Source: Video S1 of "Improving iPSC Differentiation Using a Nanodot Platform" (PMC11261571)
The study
The authors put human induced pluripotent stem cells (iPSCs) through a chemical protocol meant to turn them into heart muscle cells. They used gene expression data from cells grown on tantalum oxide nanodot surfaces to choose small-molecule drugs, then tested those drugs during the standard protocol.

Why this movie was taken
It is the no-drug control for a set of five movies, the other four each showing cells given one drug from day 5 to day 7. The cells are the iPSC line T0104, made from human blood mononuclear cells, given only CHIR 99021 (day 0 to 1) and IWR (day 3 to 5), and filmed at about day 21. Single greyscale panel, described as bright-field, with no fluorescent marker. The paper refers to clumps of cells in these cultures. Frame interval, real duration and scale are not stated.

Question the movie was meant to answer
Do the cells in this control culture show any spontaneous beating, and if so, where and over how much of the field?

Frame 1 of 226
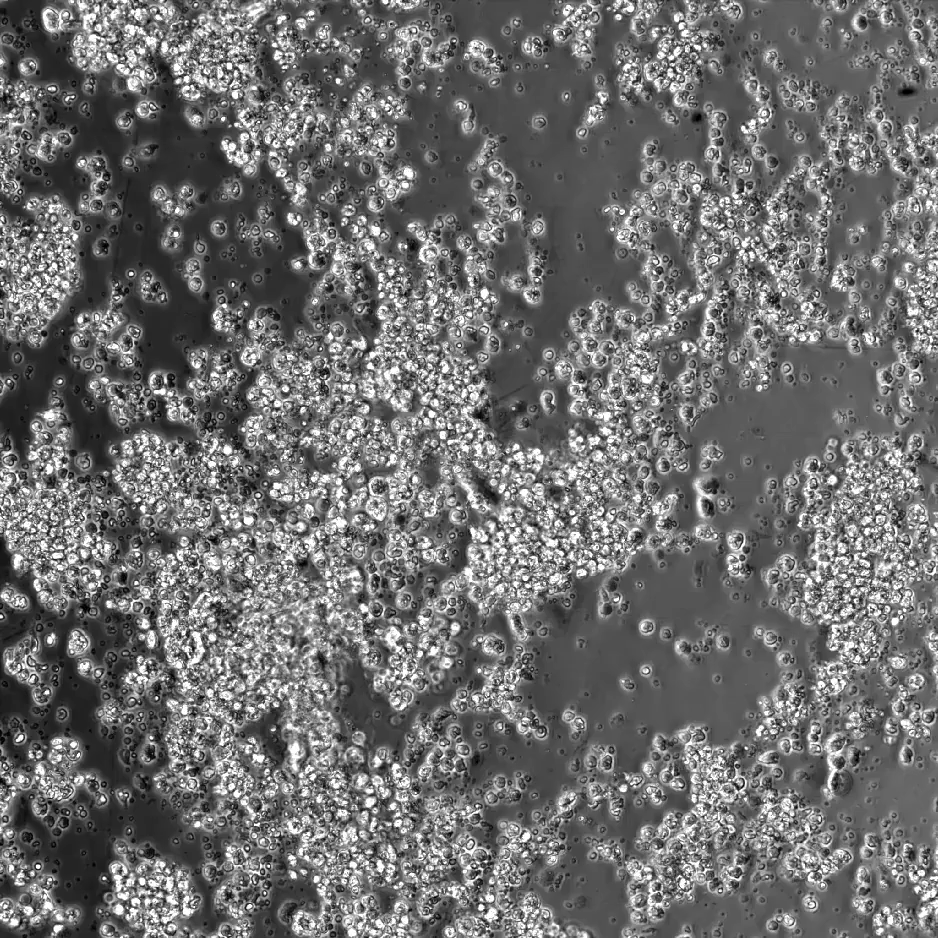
These human iPSCs were steered toward heart muscle by two Wnt switches. In general, CHIR 99021 inhibits GSK3 and so raises β-catenin signalling, which drives pluripotent cells into mesoderm; IWR then stabilises Axin and lowers Wnt signalling, which lets mesoderm take the cardiac path. In successful cultures, cardiomyocytes assemble sarcomeres, fire spontaneous action potentials, and release calcium that triggers contraction. Gap junctions spread each beat, so a connected sheet or clump shortens together and pulls on its passive neighbours. This control tests whether the two switches alone, without an added drug, yield such tissue by about day 21.

The culture now looks sparse and poorly knit: most cells are rounded and refractile, heaped into irregular clumps or scattered singly with small debris-like bodies, and cell-free substrate lies between them. That suggests many cells have detached, become stressed or died, although shape alone cannot prove death, and viable cells may lie beneath the rounded ones. A few elongated, strand-like structures run between clumps and could be adherent cells or matrix. Nothing here identifies cardiomyocytes, and a single frame cannot show beating. The test is whether any group of cells shortens and relaxes repeatedly, and whether neighbouring clumps move with it or stay still.

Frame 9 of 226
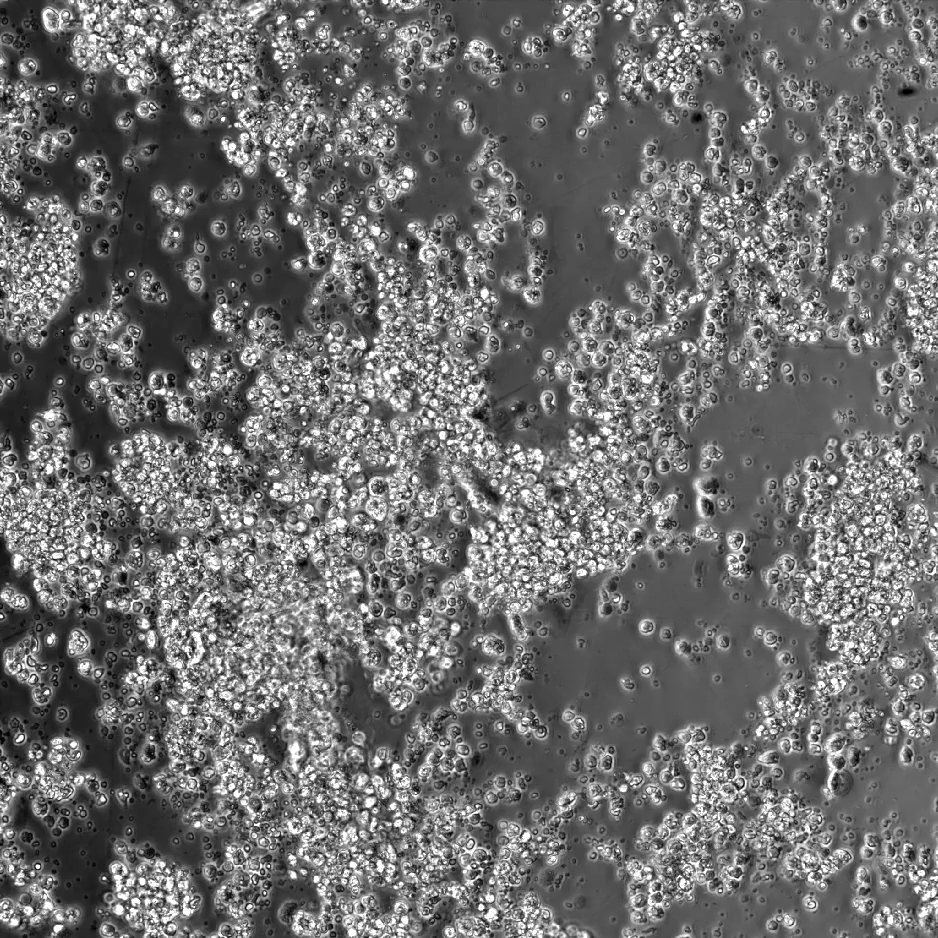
The tissue around the elongated strand that bridges two central clumps is letting go of tension. From frame 1 the cells of the two clumps ease smoothly apart, away from the strand's upper end, by a fraction of a cell's width. The movement slows as it goes and has almost stopped by frame 9. The strand itself barely moves, and the large clumps elsewhere and the scattered rounded cells stay in place.

The cells move in opposite directions on the two sides of the strand, so neither drift nor a focus change explains it well; something between the clumps was pulling them together and is now releasing them. The tail of a heartbeat-like contraction that began before filming fits this smooth, slowing return. A weakly attached clump slipping once, or non-muscle cells losing actin and myosin tension, could look similar over so few frames. A cardiomyocyte source would need to shorten and relax repeatedly at this same site.

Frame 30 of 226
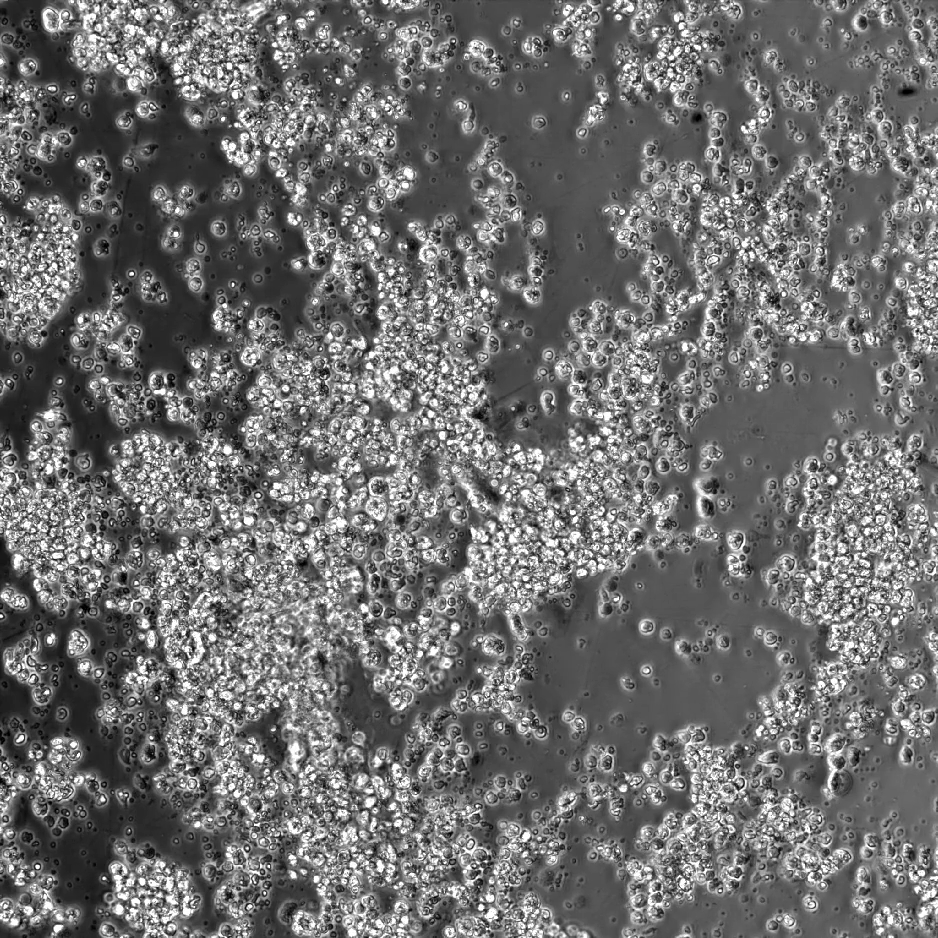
The culture shows no visible contraction over this interval. The strand keeps the arrangement it had at frame 9, and the clumps on either side of it hold their edges. The loosely placed rounded cells also stay put; attached tissue pulling beneath or beside them would be expected to jostle some of them.

The earlier release at the strand has neither reversed nor repeated, which weakens the idea of rapid beating there. It does not rule out a slow pacemaker: if filming began while the tissue was relaxing from a beat, the cells could now be in a long rest before the next one. A single slip of a weakly attached clump would also leave it still. Stillness does not show that cardiomyocytes are absent, since they could be quiescent, immature or too few to move the cells heaped around them.

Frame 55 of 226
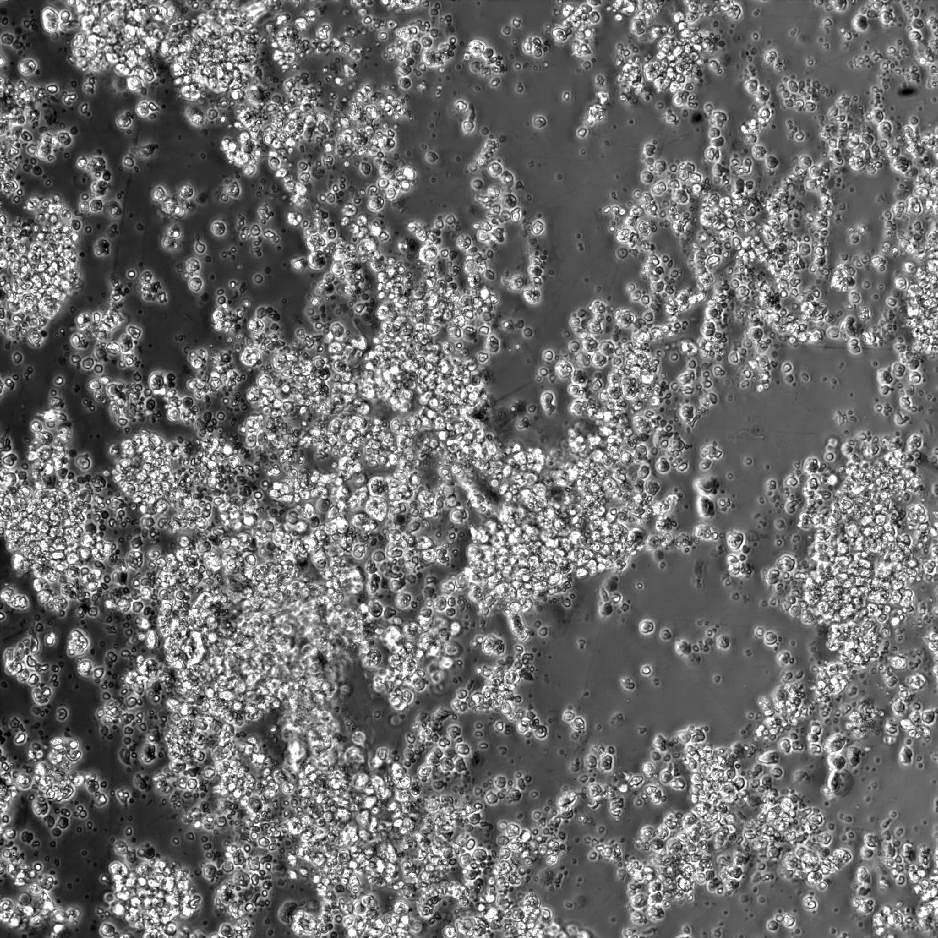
A second patch of tissue contracts, far from the central strand: a clump cut off by the edge of the field. From about frame 38 its cells are displaced toward the inside of the field, reach their furthest point between about frames 45 and 49, and then drift back, with roughly a third of the return done by frame 55. The largest shift is about a fifth of a rounded cell's width, fading to nothing at the clump's inner side. Most of the outward stroke takes about six frames, and the return is slower.

Fast shortening followed by slower relaxation in one clump, while nearby loose cells keep their places, is what a small group of cardiomyocytes would produce, probably carrying passive cells on top of them. One incomplete cycle cannot establish a rhythm, and the field edge hides how far the tissue extends. The patch around the central strand stays at rest throughout, so this pull does not spread to it. If that patch is also contractile, the two are not firing together.

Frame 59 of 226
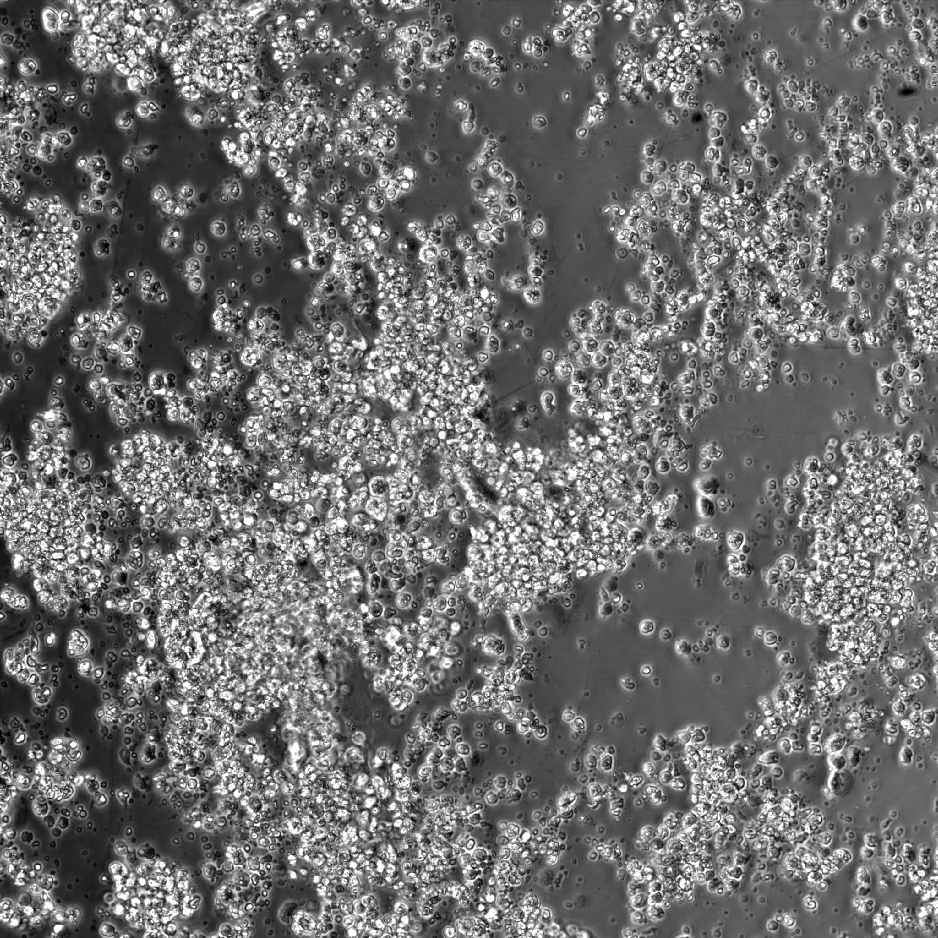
The tissue around the central strand contracts. It begins at about frame 57, and by frame 59 the cells have covered well over half of their eventual path at the strand. The main movement is in the clump across the dark cleft from the strand: the cells at its edge are drawn obliquely toward the strand's upper end, so the cleft becomes shorter and sharper. The upper clump is drawn toward the strand from the opposite side, by much less. The strand itself hardly moves, so it marks the place where the two pulls meet.

Opposite movements closing on one site argue against drift or a focus change and point to active shortening between the clumps. Together with the release seen over the first nine frames, this makes a small patch of cardiomyocytes with long pauses likely, though no marker identifies them. The clump at the field edge is still relaxing from its own contraction, which started about 19 frames earlier, so two sites are active and each keeps its own time. Other clumps and loose cells stay in place.

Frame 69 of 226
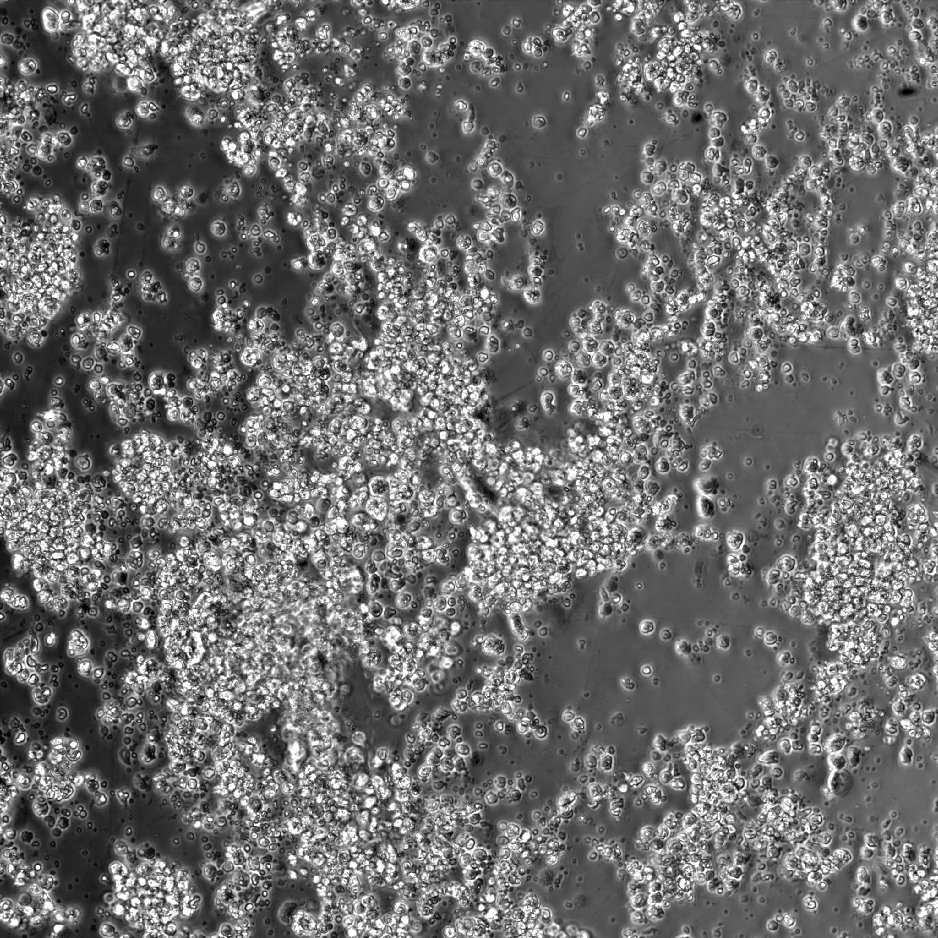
The tissue around the central strand completes its contraction, holds it, and only begins to let go. Shortening is nearly complete by about frames 61 to 64. The cells then stay close to their furthest point for several frames, and at frame 69 they still hold more than four fifths of the displacement. At the peak, the cells across the cleft from the strand have been pulled roughly half a rounded cell's width toward the strand's upper end.

A quick rise, a held phase and then a slow start to relaxation fit a cardiac twitch better than a slip, which would not be held and released. In cardiomyocytes generally, relaxation starts as calcium is pumped back into the sarcoplasmic reticulum by SERCA and exported by the sodium-calcium exchanger, letting myosin release actin; that probably applies here, though calcium is not imaged. The edge clump meanwhile finishes most of its slower return. The central patch is still held while the edge clump lets go, which shows that they are not one mechanical unit.

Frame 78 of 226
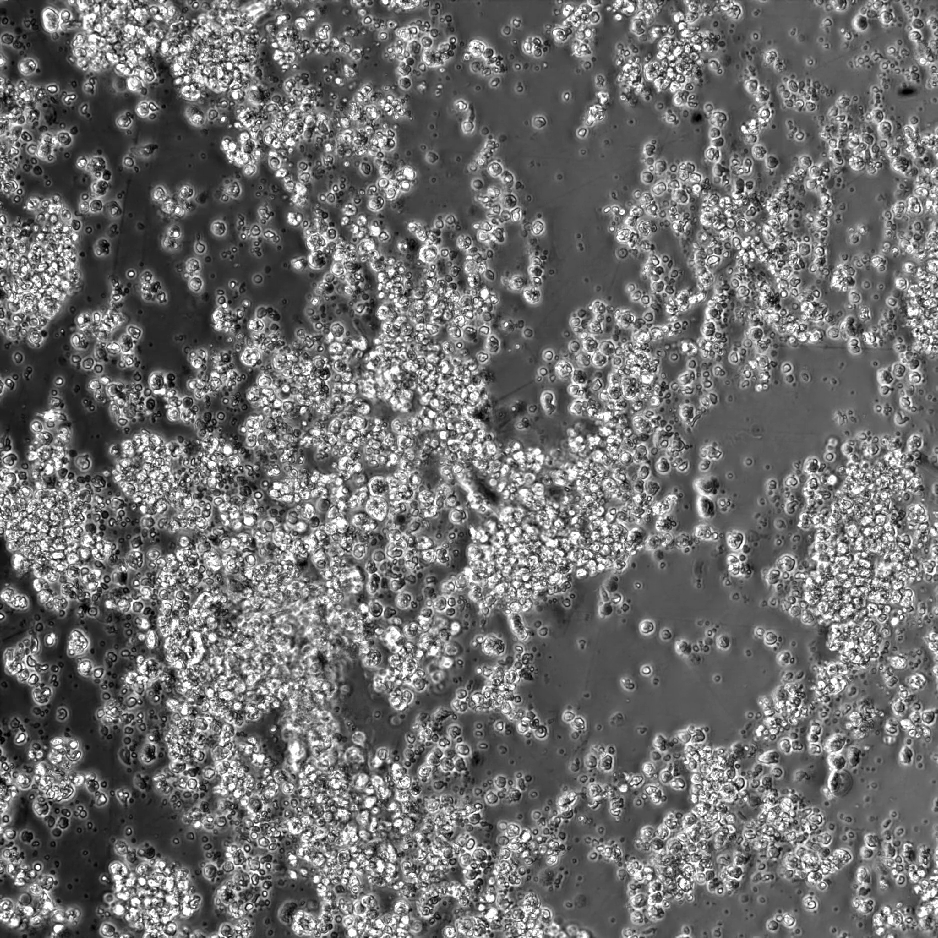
The tissue around the central strand is in the main part of its relaxation. Between frames 69 and 78 the displacement falls from more than four fifths of its peak to about half. The cells across the cleft move back from the strand's upper end, the upper clump eases away on its side, and the dark cleft lengthens again. The return is still under way at frame 78.

The return covers this half of the distance in about ten frames, whereas most of the shortening took about four to six. In other work, single human iPSC-derived cardiomyocytes filmed without labels also relaxed more slowly than they contracted (PMC3984432), so the asymmetry is expected for heart muscle. Recoil of matrix and of the passive cells heaped on top may slow it further. The edge clump reaches rest at about frame 75, completing its first visible cycle. Other clumps remain still.

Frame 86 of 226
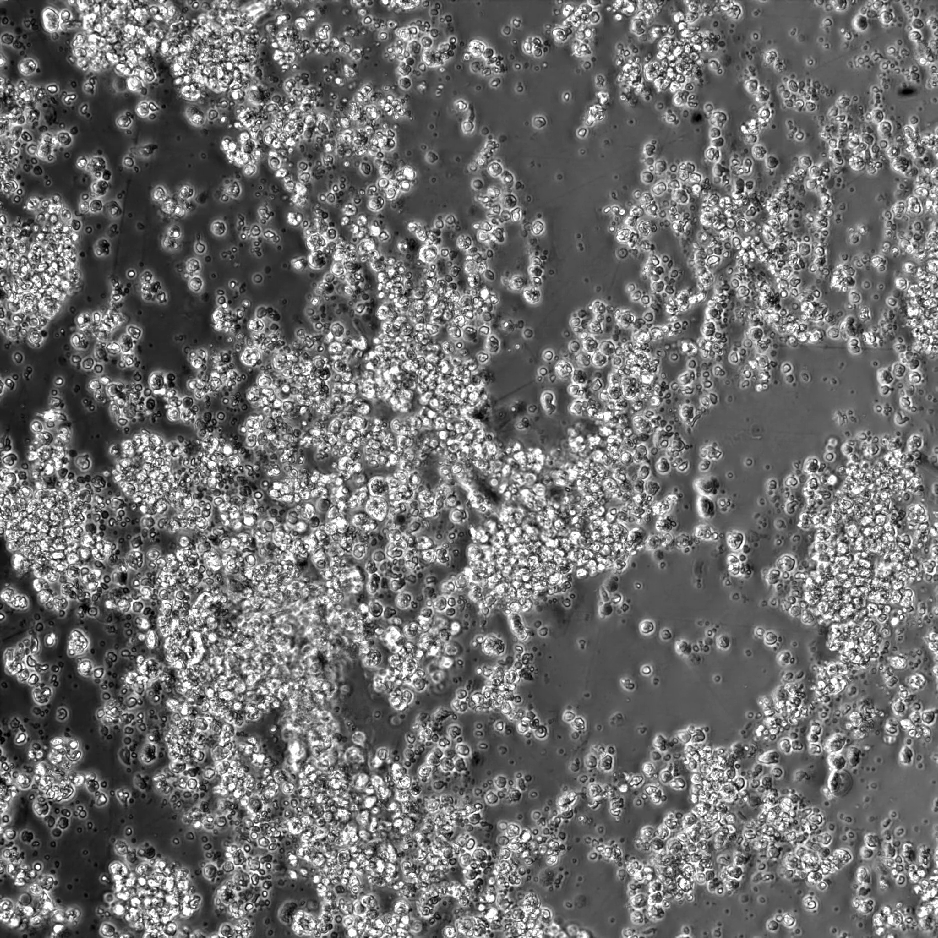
The tissue around the central strand is finishing its relaxation. The displacement falls from about half of its peak at frame 78 to roughly a sixth at frame 86, as the clumps on both sides ease back from the strand. The last part of the return is not uniform: the cells across the cleft recover much of one component of their movement early, pause, and then complete it, while the other component declines steadily.

That stepped return suggests more than one element is being unloaded, for example two groups of contractile cells that let go at slightly different times, or muscle that relaxes first and stretched matrix and passive cells that recoil later. The movie cannot separate these. The state at frame 1 resembles the state near frame 80, about 23 frames after shortening began. If the beats have the same shape, an earlier one probably started about that long before filming, giving a first interval near 80 frames. The edge clump stays at rest.

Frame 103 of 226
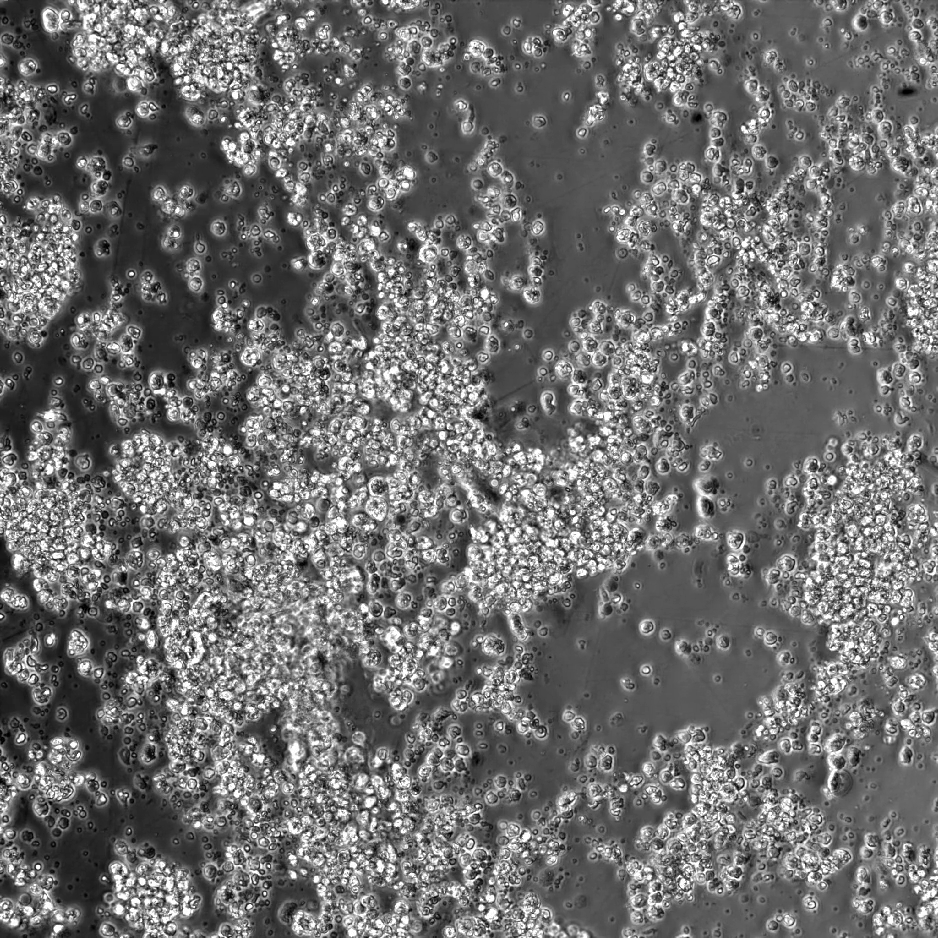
The tissue around the central strand completes its relaxation by about frame 90 and then rests to frame 103. The clumps on either side return to the positions they held before frame 57, so the whole cycle, from first shortening to full return, takes about 30 frames. The return to the same arrangement shows that the tissue is anchored and elastic and has not torn or slipped. The edge clump is also at rest, and no other clump moves.

One complete cycle with fast shortening, a held phase and slow recovery makes cardiomyocyte contraction the best explanation, although no marker confirms it. The cells are probably between action potentials, with calcium low and a pacemaker cell depolarising slowly; neither is imaged. If the earlier beat began about 23 frames before filming, a regular source would fire again near frame 137. Rare, slow beating could reflect a small, immature group of cardiomyocytes, but that is a guess.

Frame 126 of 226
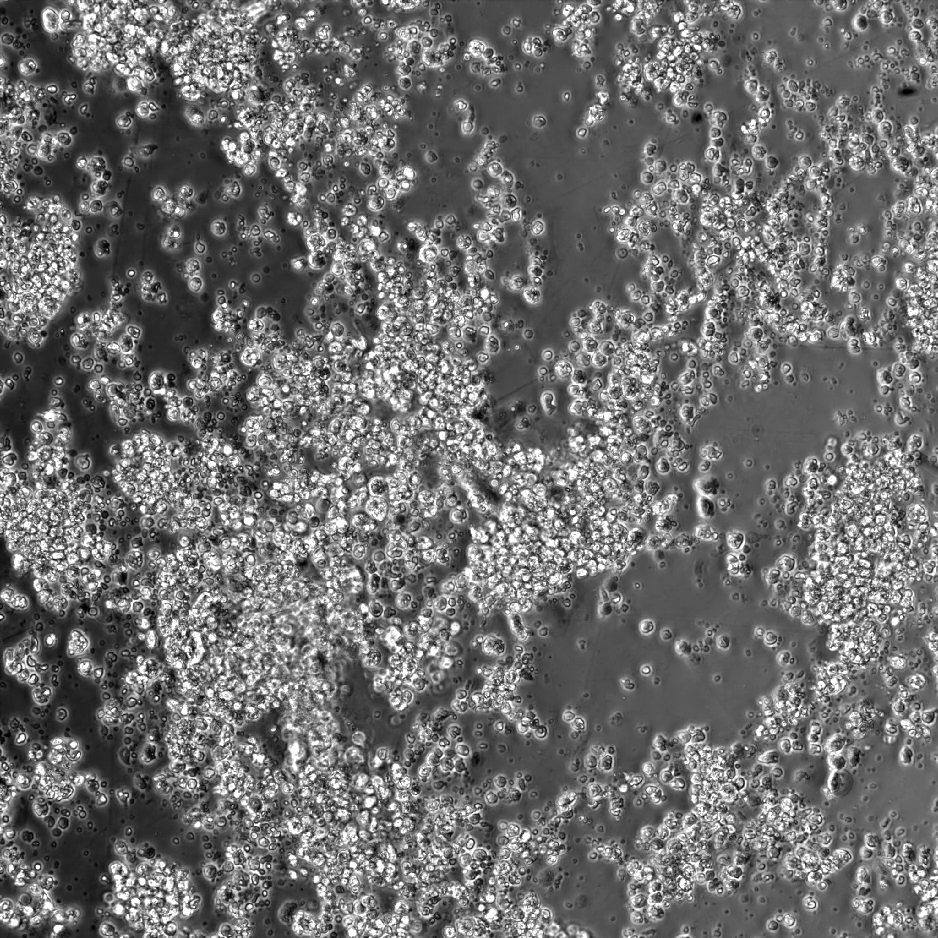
Both contractile sites rest through frame 126. The strand and its dark cleft keep their arrangement, the rounded cells of the clumps on either side hold their places, and the edge clump does not move. A beat like the last one displaced cells for about 30 frames, so it could not have been missed here.

The rest since the central contraction began at about frame 57 is now almost 70 frames, which is still within the roughly 80 frames suggested by the relaxation caught at the start of filming. The quiet therefore does not argue for irregular firing. The edge clump has been silent longer since its contraction began at frame 38, so its pacemaker is either slower or less regular. If cardiomyocytes drive these sites, spontaneous depolarisation toward threshold probably sets the long pauses, which is not measured here. No other clump moves.

